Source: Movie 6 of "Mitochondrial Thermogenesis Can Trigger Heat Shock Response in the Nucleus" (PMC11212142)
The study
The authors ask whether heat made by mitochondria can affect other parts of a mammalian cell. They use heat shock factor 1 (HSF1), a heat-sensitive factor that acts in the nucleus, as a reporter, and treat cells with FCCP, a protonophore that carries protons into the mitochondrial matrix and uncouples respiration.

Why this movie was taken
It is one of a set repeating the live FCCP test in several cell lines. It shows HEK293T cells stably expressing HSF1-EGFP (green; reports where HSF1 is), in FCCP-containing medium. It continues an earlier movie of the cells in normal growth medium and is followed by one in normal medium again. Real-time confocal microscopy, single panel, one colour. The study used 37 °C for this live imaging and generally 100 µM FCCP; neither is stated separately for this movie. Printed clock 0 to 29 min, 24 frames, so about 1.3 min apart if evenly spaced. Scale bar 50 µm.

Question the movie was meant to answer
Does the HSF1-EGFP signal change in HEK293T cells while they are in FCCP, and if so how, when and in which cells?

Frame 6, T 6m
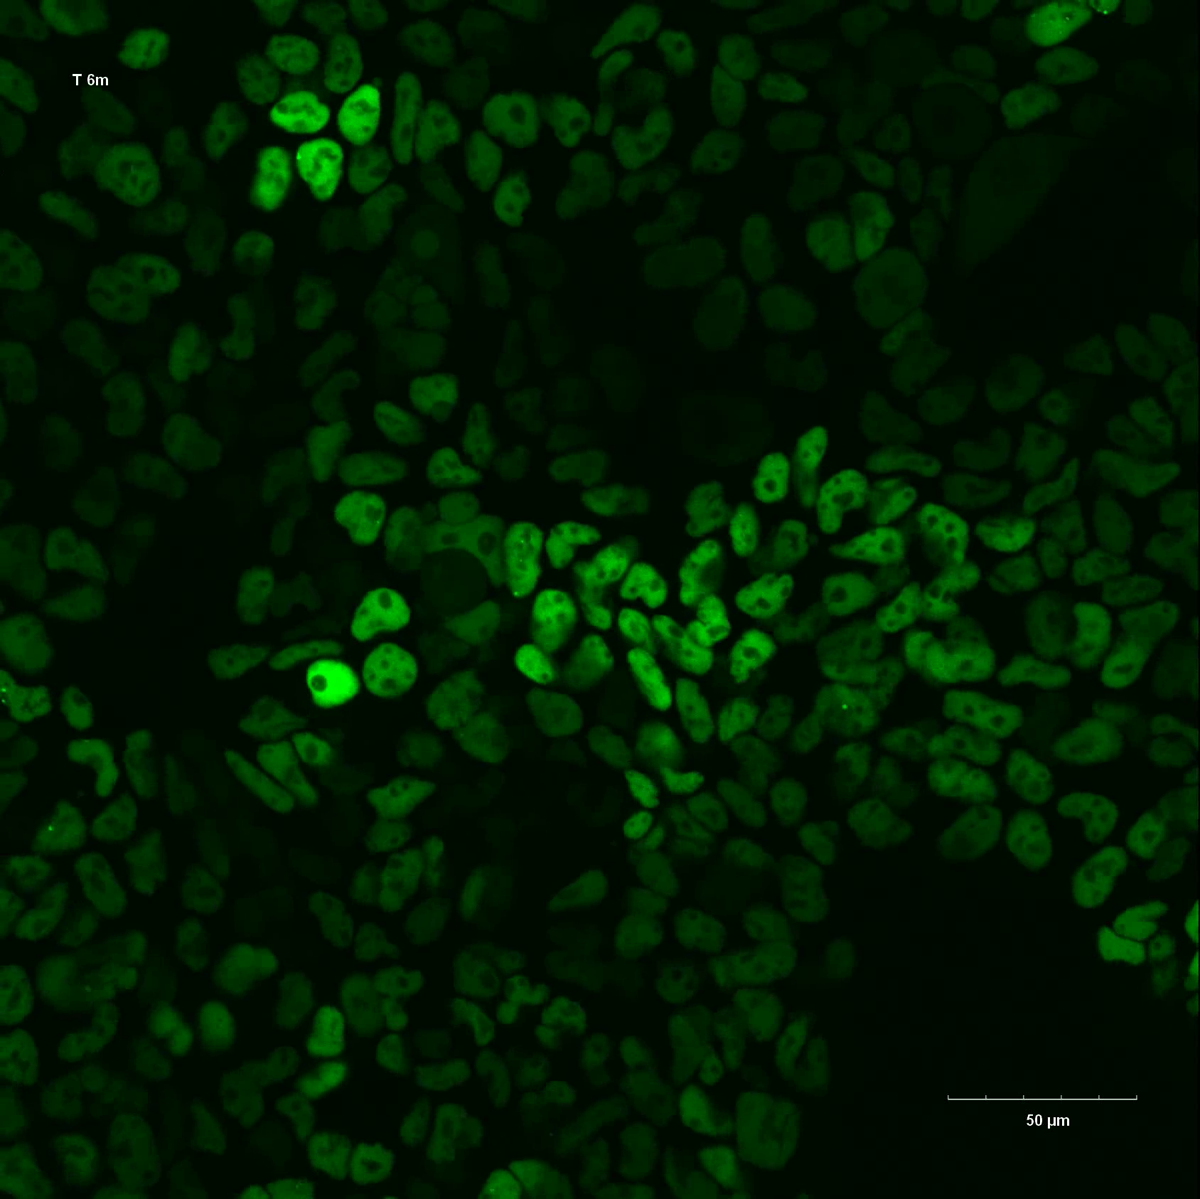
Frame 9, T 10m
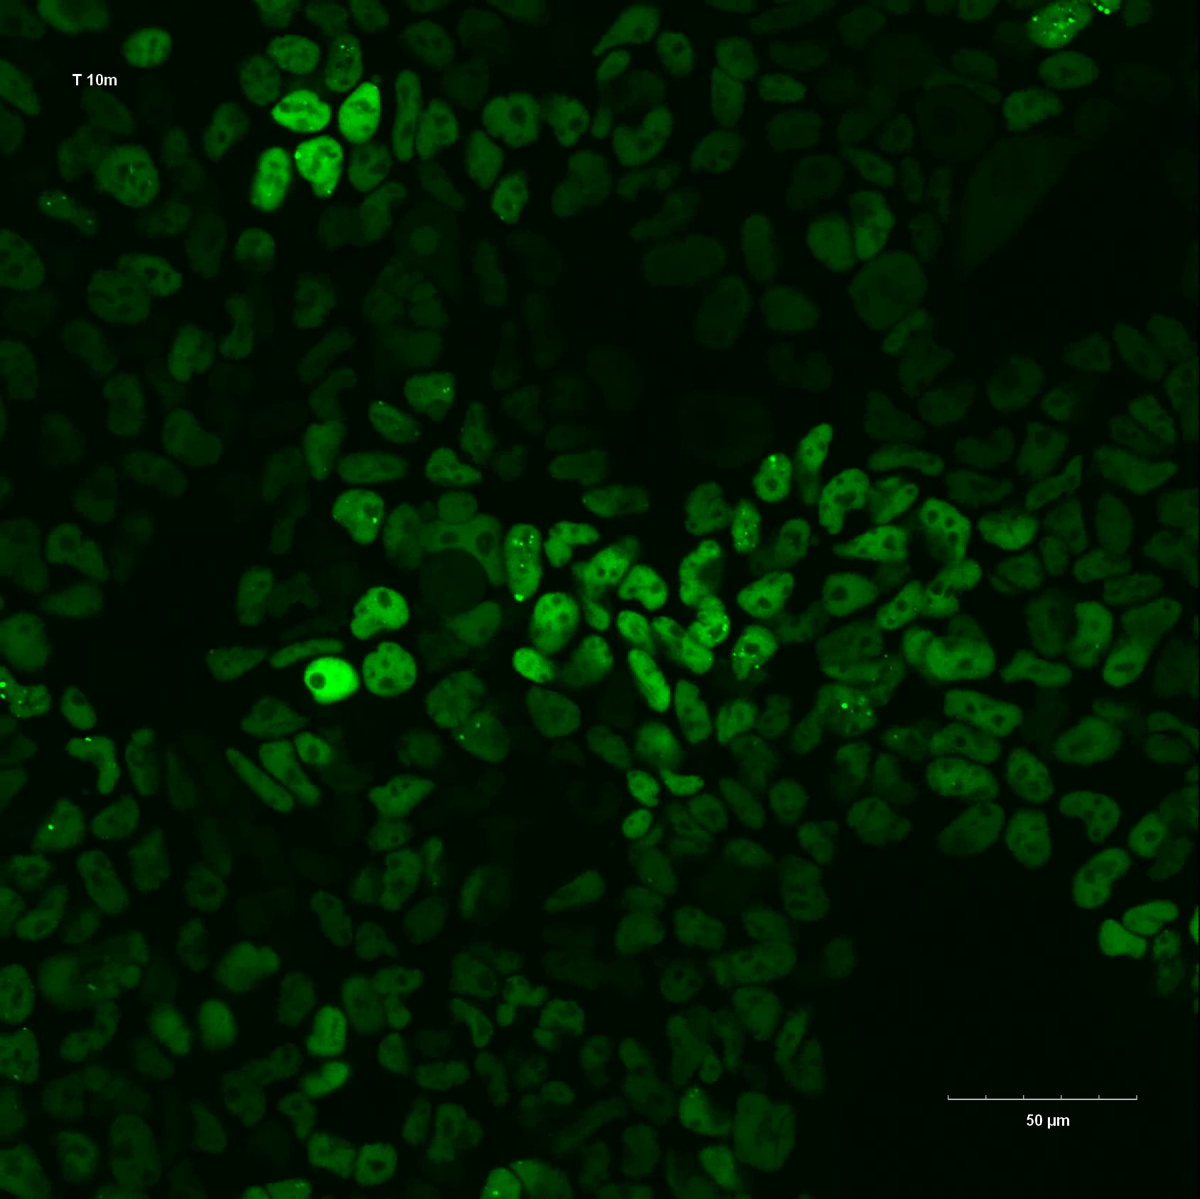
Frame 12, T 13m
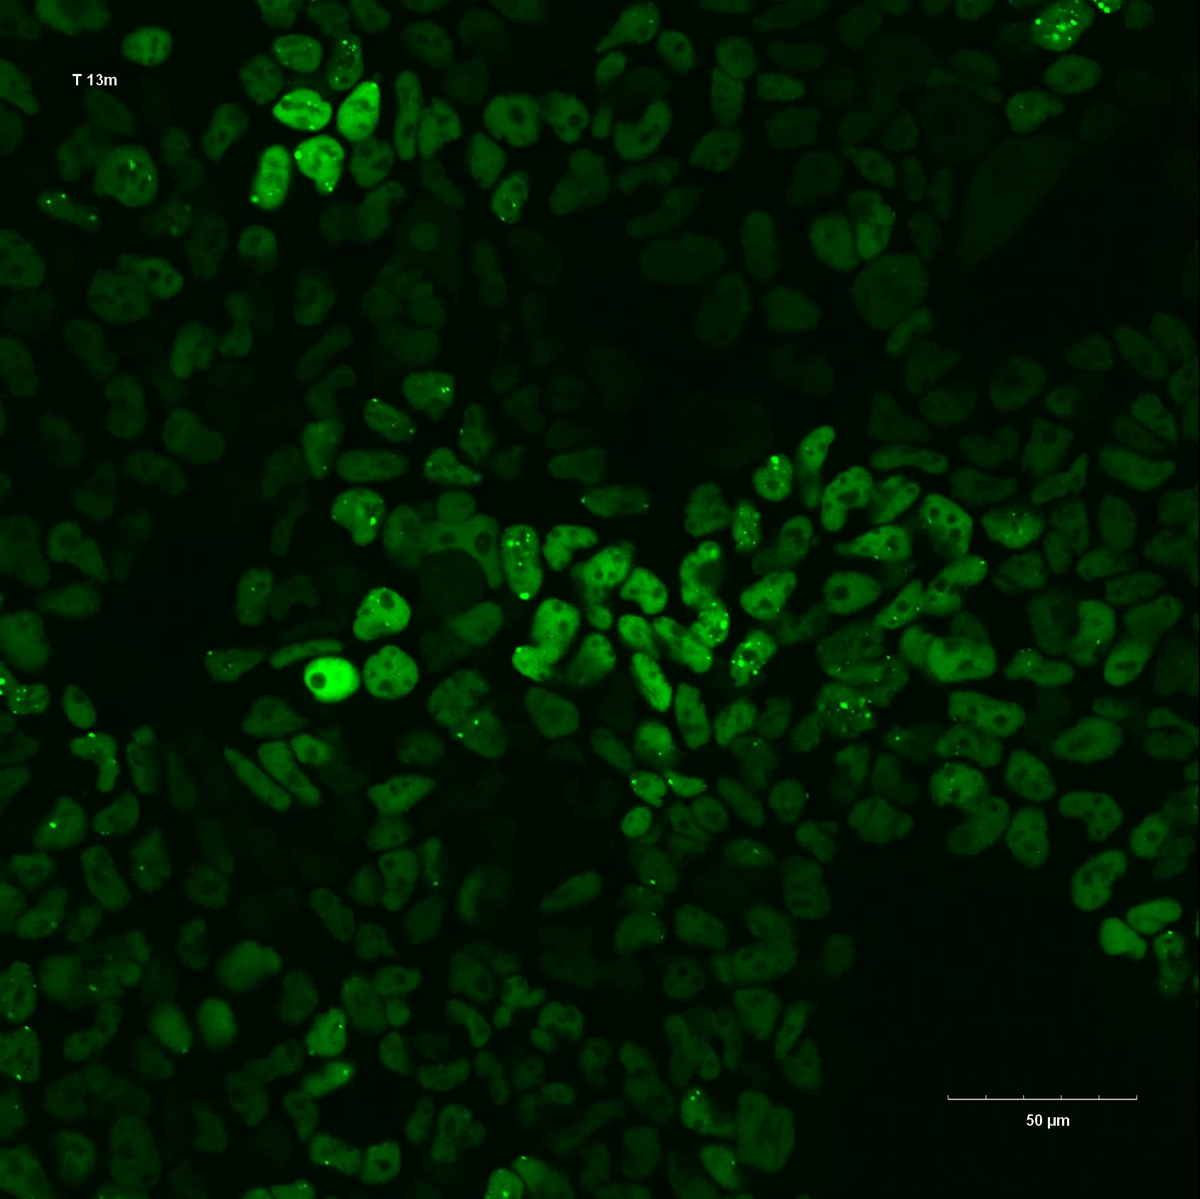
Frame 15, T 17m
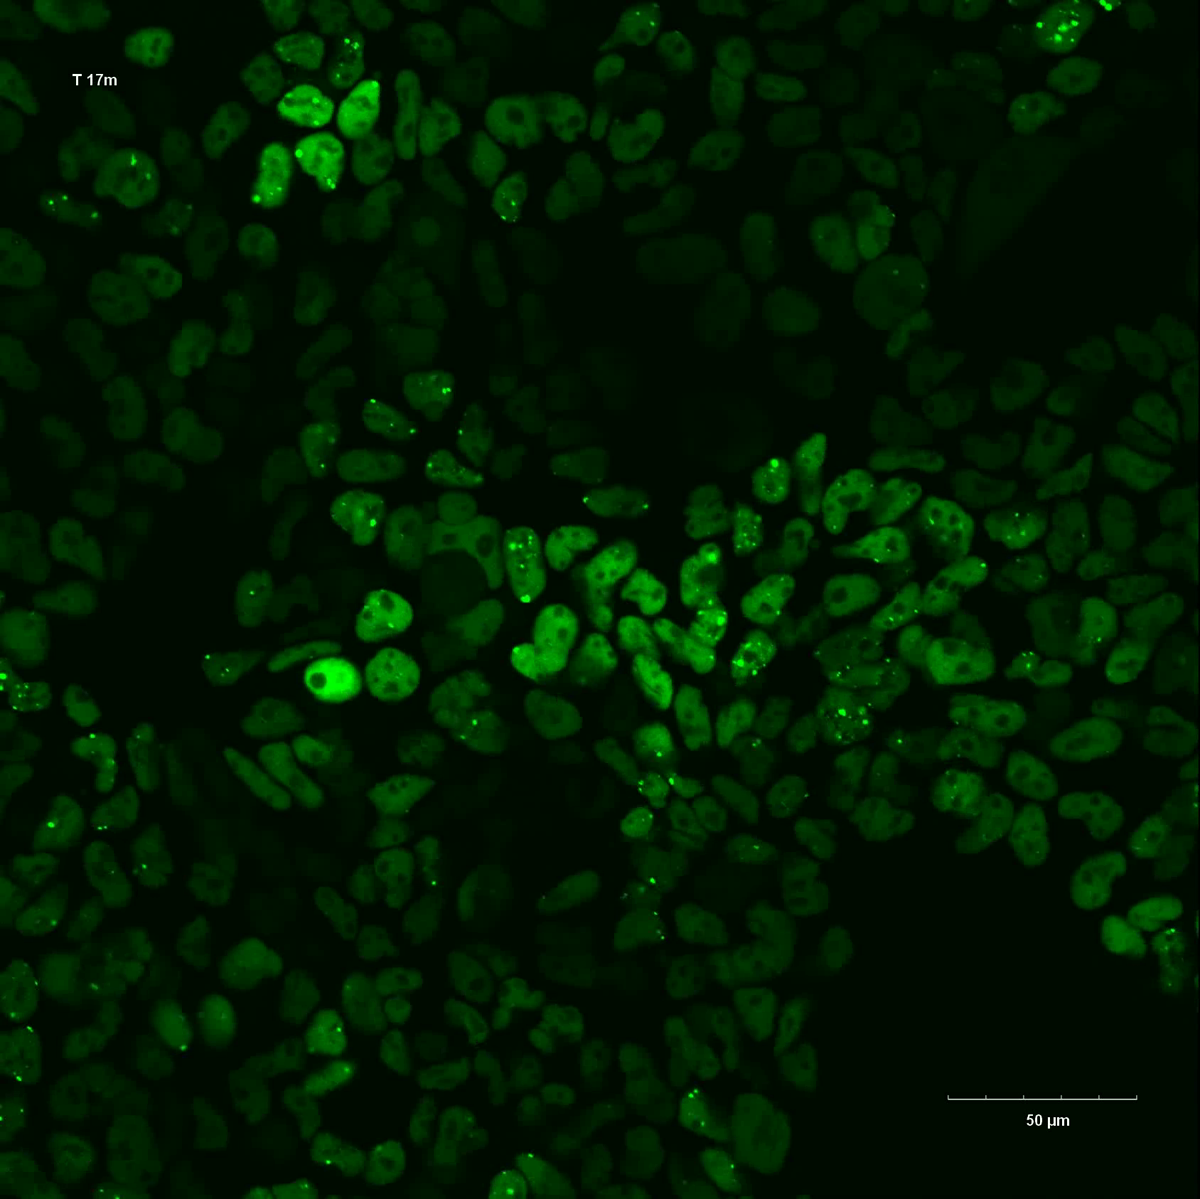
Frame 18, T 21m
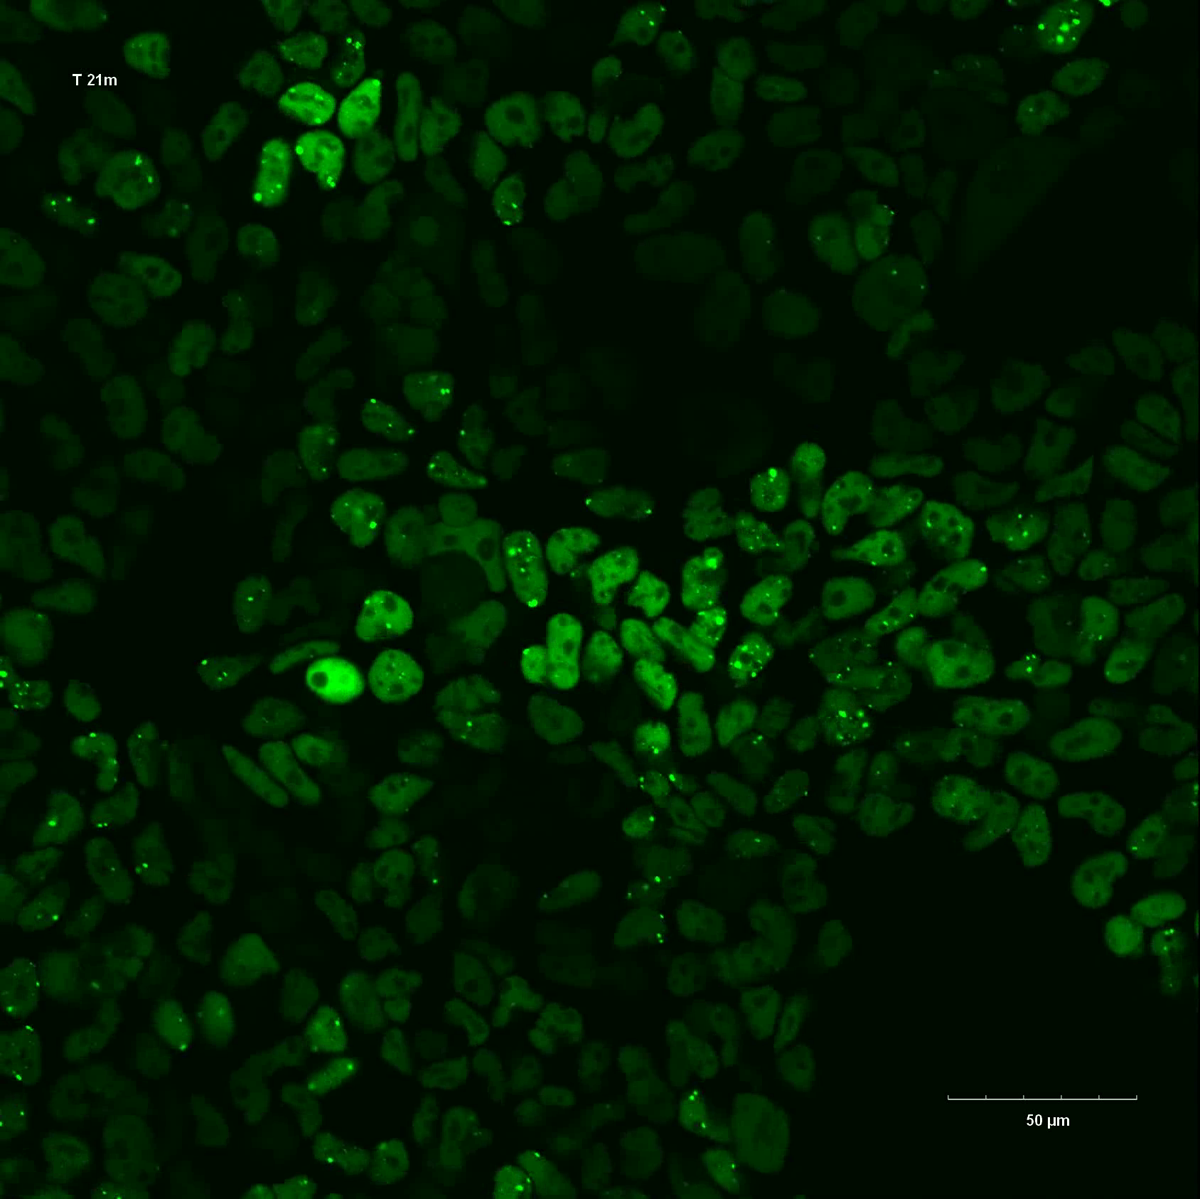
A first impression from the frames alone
HSF1 condensation looks switch-like within a cell, with a widely variable lag between cells. Foci present since 8 min grow until about 17 to 21 min and then hold, while the share of nuclei with foci still climbs (about 15% at 13 min, 21% at 17, 36% at 29) without a plateau. Each cell therefore seems to finish a fairly short programme of its own, and most of the population spread lies in when it starts. A shared FCCP stress acting on cell-specific thresholds, such as free HSP70 or mitochondrial load, would do this (inference). A uniform graded stress with uniform cells would not. Late detection of small foci could stretch the apparent lag.

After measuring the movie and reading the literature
Nuclei that respond late build HSF1 spots slower
After FCCP, single nuclei start gathering the heat-shock factor HSF1 into spots at very different times, and late starters do not repeat the early starters' quick programme: they build spots about three times more slowly and, in the one field followed through washout, tend to lose them sooner.

What would decide this, z-stacks and HSP70 or mitochondrial reporters in the same cells, does not exist in these movies; cause is therefore untested.

HEK293T nuclei in FCCP do not answer together. Nuclei with HSF1-EGFP foci rise from 0.4% at frame 5 to 20% at frame 13 and 33% at frame 24, against 0-0.4% without drug. Of 275 tracked nuclei, 102 begin during the film, half of them between 12.7 and 21.7 min. The variable delay is real, and mostly silent: nuclei pass from near-baseline to detection in 2.5 to 4.5 min. This part of the first reading stands, although dim nuclei are scored less well.

The same programme for every cell does not stand. Growth over the first 5 min falls about threefold from early to late starters (rho -0.55, n=87), also after correction for brightness and area and in bright nuclei alone. Only 6 of 43 late starters reach the early median slope. A fixed programme with a variable start was simulated with 108 settings; none reached the measured contrast correlation of -0.46, the lowest being -0.27. The hold after 17-21 min is approximate and belongs to the eight earliest nuclei; starters at frames 11-12 grow 1.8-fold afterwards. Not every measure is graded: the two latest groups reach high contrast equally often.

Two U2OS movies repeat the coupling: movie 9, rho -0.76, n=42, and movie 2, rho -0.65, n=74, both surviving correction for brightness. In movie 9, 43 of 45 nuclei responded, setting aside three flat pre-drug tracks, so the low HEK293T fraction is not general. MCF10A and A549 were not tested.

Washout of the same HEK293T field suggests first in, last out. A threshold-free measure gives rho -0.56 (n=63), -0.38 after correction for contrast, amount and brightness, and -0.53 in 30 nuclei of matched contrast. It is one field.

The simplest reading is a graded, cell-specific drive that sets both when foci appear and how fast they grow, perhaps above a threshold. HSF1-EGFP level contributes (15 to 68% responders across brightness quartiles). Whether the drive is chaperone reserve, drug uptake or heat is not shown. Foci clipped by the single plane, or a drive that weakens with time, remain possible.

The paper plots mean foci per cell and the fraction responding, about 35% after 1 h FCCP, and shows this field as unquantified stills. It does not link timing, growth and loss in the passages and figures seen. The nearest single-cell HSF1 study could not be read.

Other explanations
1) Fixed programme, variable start (first reader). For: wide, mostly silent delay; earliest 8 nuclei near plateau. Against: its own refutation criterion is met in three movies. Simulations with a common rise time, independent start, variable amplitude, noise and detection threshold: 0 of 108 parameter sets reach the measured contrast correlation of -0.46; lowest -0.27. About 7%.
2) Detection or focal-plane artefact (foci clipped by the single plane, dim compressed nuclei). For: responders are brighter, foci clipped by the plane look both late and slow. Against: holds in bright nuclei, absolute units and two U2OS movies. No z-stack exists here, so not excluded. About 13%.
3) FCCP arriving as a local wave. Against: nearest-neighbour onset r -0.06, p=0.63, in responders. Long-range gradient or depth access not tested. About 3%.
4) Drive weakening with time (drug loss, adaptation), slowing whatever starts late. For: would give the same correlation. Against: starters at frames 11-12 still grow 1.8-fold late in the film. Not excluded as a contributor; about 2% alone.

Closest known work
PMC11212142, the source (opened), is the nearest: same movies, reversible foci, fraction responding; only averages. New here is the per-nucleus coupling of onset to growth, and tentatively to loss.
PMC3704536 (opened by keyword): HSF1-eGFP exchange in nuclear stress bodies by FCS/FRAP under heat; same reporter class, no per-cell assembly timing in passages read.
PMC13705371 (opened by keyword): nuclear stress bodies by cell type; the one passage returned is on culture heterogeneity.
PMC5809143, PMC6779467 (abstracts): HSP70 titration of yeast Hsf1, a possible basis for graded drive.
PMC8368079 (abstract): threshold and growth of huntingtin inclusions in yeast.
A 2020 Gaglia et al. study of HSF1 foci in single cells (from memory) is a likely closer precedent; the id tried, PMC7135912, was not in the collection, so it is unread.

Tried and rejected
Fixed programme with variable start: slopes and 108 simulated settings speak against it. Brightness or area as sole driver: coupling remains. Compression step at frame 13 (14.8 to 19.7%): results hold without those onsets. Neighbour-to-neighbour spread: none. Correction: in movie 9, three tracks flagged before the drug have flat traces, probably printed overlay; they were not removed by the larger mask but do not enter the slope test. First, thresholded washout measure replaced by an unthresholded one. Slope uses foci content in HEK293T and peak contrast in U2OS; contrast in HEK293T gives -0.46.

